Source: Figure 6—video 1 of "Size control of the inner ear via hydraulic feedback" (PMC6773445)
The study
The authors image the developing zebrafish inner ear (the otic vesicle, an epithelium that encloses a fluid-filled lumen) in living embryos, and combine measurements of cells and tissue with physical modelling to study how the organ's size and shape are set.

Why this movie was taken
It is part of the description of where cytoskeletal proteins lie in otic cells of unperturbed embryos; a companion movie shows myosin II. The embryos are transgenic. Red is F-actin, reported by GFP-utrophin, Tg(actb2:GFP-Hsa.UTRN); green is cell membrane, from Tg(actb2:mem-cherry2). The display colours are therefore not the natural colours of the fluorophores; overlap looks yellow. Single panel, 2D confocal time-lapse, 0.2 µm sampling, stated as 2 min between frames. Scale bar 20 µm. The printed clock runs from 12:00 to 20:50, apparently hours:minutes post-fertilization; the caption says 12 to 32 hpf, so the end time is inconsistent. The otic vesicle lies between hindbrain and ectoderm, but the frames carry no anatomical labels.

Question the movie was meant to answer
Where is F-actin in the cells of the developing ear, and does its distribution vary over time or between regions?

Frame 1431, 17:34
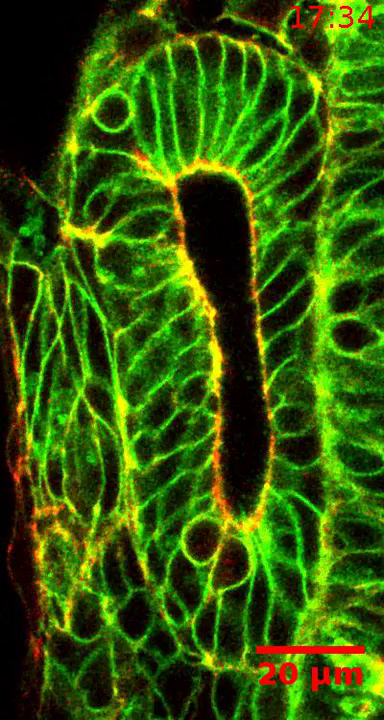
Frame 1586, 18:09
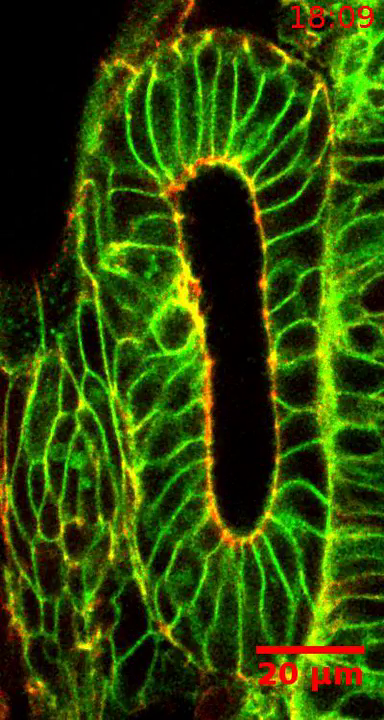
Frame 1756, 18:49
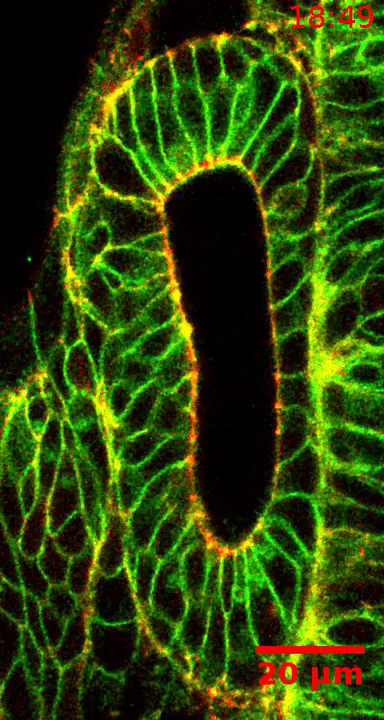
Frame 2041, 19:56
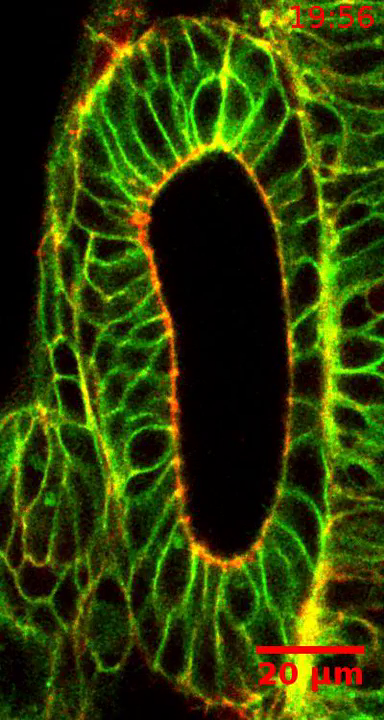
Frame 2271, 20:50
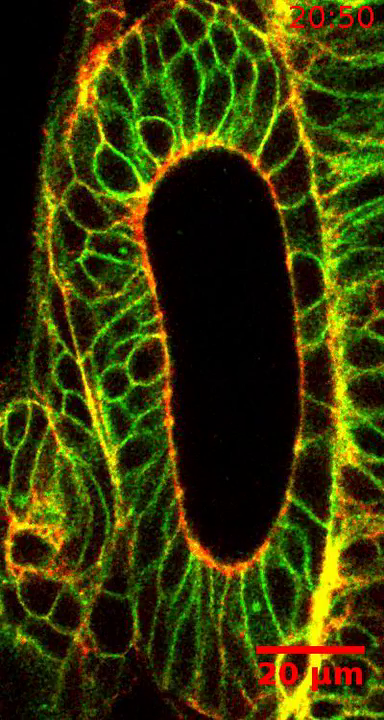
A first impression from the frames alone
One lumen corner stays angular and repeatedly shows utrophin-rich material. Seen: the corner has a utrophin-rich notch or small loop at 18:03-18:34, a red-filled rounded cell or remnant near 19:11-19:18, a knob by 19:48-19:56 and a broad patch by 20:50. The lumen outline stays bent there while the rest becomes smoother. The earlier oblique F-actin line (16:17-17:48) ended at this corner. Established: a uniformly tensed wall under pressure should round out. Inference: this may be a single persistent site (junctional hub, local apical constriction, delamination or specialised sensory-cell site) and not several unrelated fluctuations. Section changes, especially at 18:49, weaken the continuity.

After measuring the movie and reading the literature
Ear lumen's front-outer corner: a persistent actin-rich site
In one actin movie of a growing fish ear, the front-outer corner of the fluid space stays more bent than its mirror corner and ends with a thick actin patch where a line of actin once ran outwards; a bend or line recurs there in three other movies and fits an already described transient structure of the nerve-forming region.

The zebrafish otic lumen opens as a slit and inflates. The first reader saw its upper lateral corner stay angular and repeatedly show utrophin-rich material, and asked whether this is one persistent site. What cannot be tested comes first: there is no 3D stack, no polarity or fate marker and no laser cut, so cause and tension stay open.

The asymmetry is real in this section. The anterolateral corner turns more than its mirror in 192 of 192 unique frames from 17:38 on, about 49-71 against 30-41 degrees. But the corner rounds: its peak curvature falls from 0.21 to 0.12 per um as section area grows 2.6-fold, so the bend nearly scales. The posterior pole is almost as curved, and a plane jump at frame 1751 adds about 14 degrees.

The actin story is less continuous than described. A bright line runs outward from the corner and shortens onto it by 18:03-18:34. Then, until the jump, actin behind the corner is ordinary: above the posterolateral wall in only 9 of 46 frames. It rises later, to 40 of 40 frames after about 20:11, as a knob and then a broad patch. The red-filled body at 19:11-19:18 is most likely a mitotic cell leaving the plane.

Some mark at this corner is present in three of four other movies. The bend is measured in two: membrane (61-81 against 33-38 degrees, then relaxing) and a cytochalasin-treated ear (199 of 199 frames). The myosin movie shows a clear outward spur by eye, yet its contour is not more bent than its mirror and its myosin is no stronger than at the posterior pole. At 25 hours the corner is smooth by eye.

The source paper shows the spur in Figure 6E and 6F, apparently without comment. Its Figure 6 supplement 1 shows pole cells drifting to this wall at 25-30 hours, a rival for the late patch.

The nearest paper opened, PMC5476427, describes a transitory anterolateral Pard3 scaffold running from lumen to periphery in the neurogenic domain, with apposed mitoses and an anterior lumen deformation. Neuroblasts leave this region from 17 hours (PMC10651105).

I conclude, at about 0.65, that the corner is the luminal end of that scaffold. One site is plausible for three of the four listed events; a mechanical hub is untested. What is left as new is small: actin and myosin on the line, and a late patch in one movie. Pard3, neurog1 and utrophin together in 3D would decide.

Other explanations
1. Unrelated events at one place: about 0.17. For: the 19:11 body is a mitotic cell; actin is ordinary there in most frames of 1557-1749. Against: asymmetry in 192 of 192 frames; line and bend recur in other movies.
2. Delaminating neuroblasts supply the late knob and patch (compatible with the main reading): about 0.3. For: anterolateral delamination 17-30 hpf, myosin near Pard3 in those cells (PMC10651105). Against: 0 cells seen leaving through the patch.
3. Sensory-pole cells moving laterally: about 0.15. For: Fig 6 supplement 1A shows pole cells treadmilling from the anterior pole to the anterolateral wall at 25-30 hpf, and poles keep actin. Against: later than this movie; explains the patch but not the earlier outward line.
4. Section or focus change only: about 0.1. For: 51 to 65 deg step at the jump; the myosin spike comes and goes. Against: AL exceeds its mirror on both sides of the jump.
5. Local tension resists rounding: untested. The corner rounds in absolute terms; with cytochalasin the bend persists (50 to 53 deg) while cortical myosin fades by eye, which weakly disfavours active pull; no untreated pair.

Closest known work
PMC5476427 (Hoijman 2017; opened, checks, passages and legends, not images): anterolateral protuberance; anterior region unfolded about 3 h longer; transitory Pard3 scaffold perpendicular to the lumen surface from lumen to periphery, mitoses apposed; lumen deformation found only anteriorly in wild type. Same place, time, geometry, transience. Differs: Pard3 rather than F-actin or myosin on the scaffold; no time course of the corner or late actin patch in the passages read. Left as new: actomyosin on the line, and the measured bend and late patch (1 actin movie).
PMC10651105 (Banon and Alsina 2023; opened): neuroblasts delaminate anterolaterally 17-30 hpf with apical narrowing, Pard3 relocation and nearby myosin. Differs: single cells, imaged 24-36 hpf, no lumen corner.
PMC5243114: seen in search, not opened. Hoijman 2015: not found in searches, not read.

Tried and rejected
Corner as sharpest point throughout: rejected. Ellipse residual: not specific, AL and posterior pole both 2-3 um outside. Red-filled body as delaminating or dying remnant: disfavoured, mitosis likelier. Continuous actin enrichment from 18:03 on: rejected, 9 of 46 frames above PL before the jump. Raw intensities over time: not used, gain step near 2100. First cytochalasin contour failed on crosshairs; replaced by a run with them removed. First scale-bar reading wrong; a check used. Late membrane medial curvature of 0.26 comes from a contour leak.

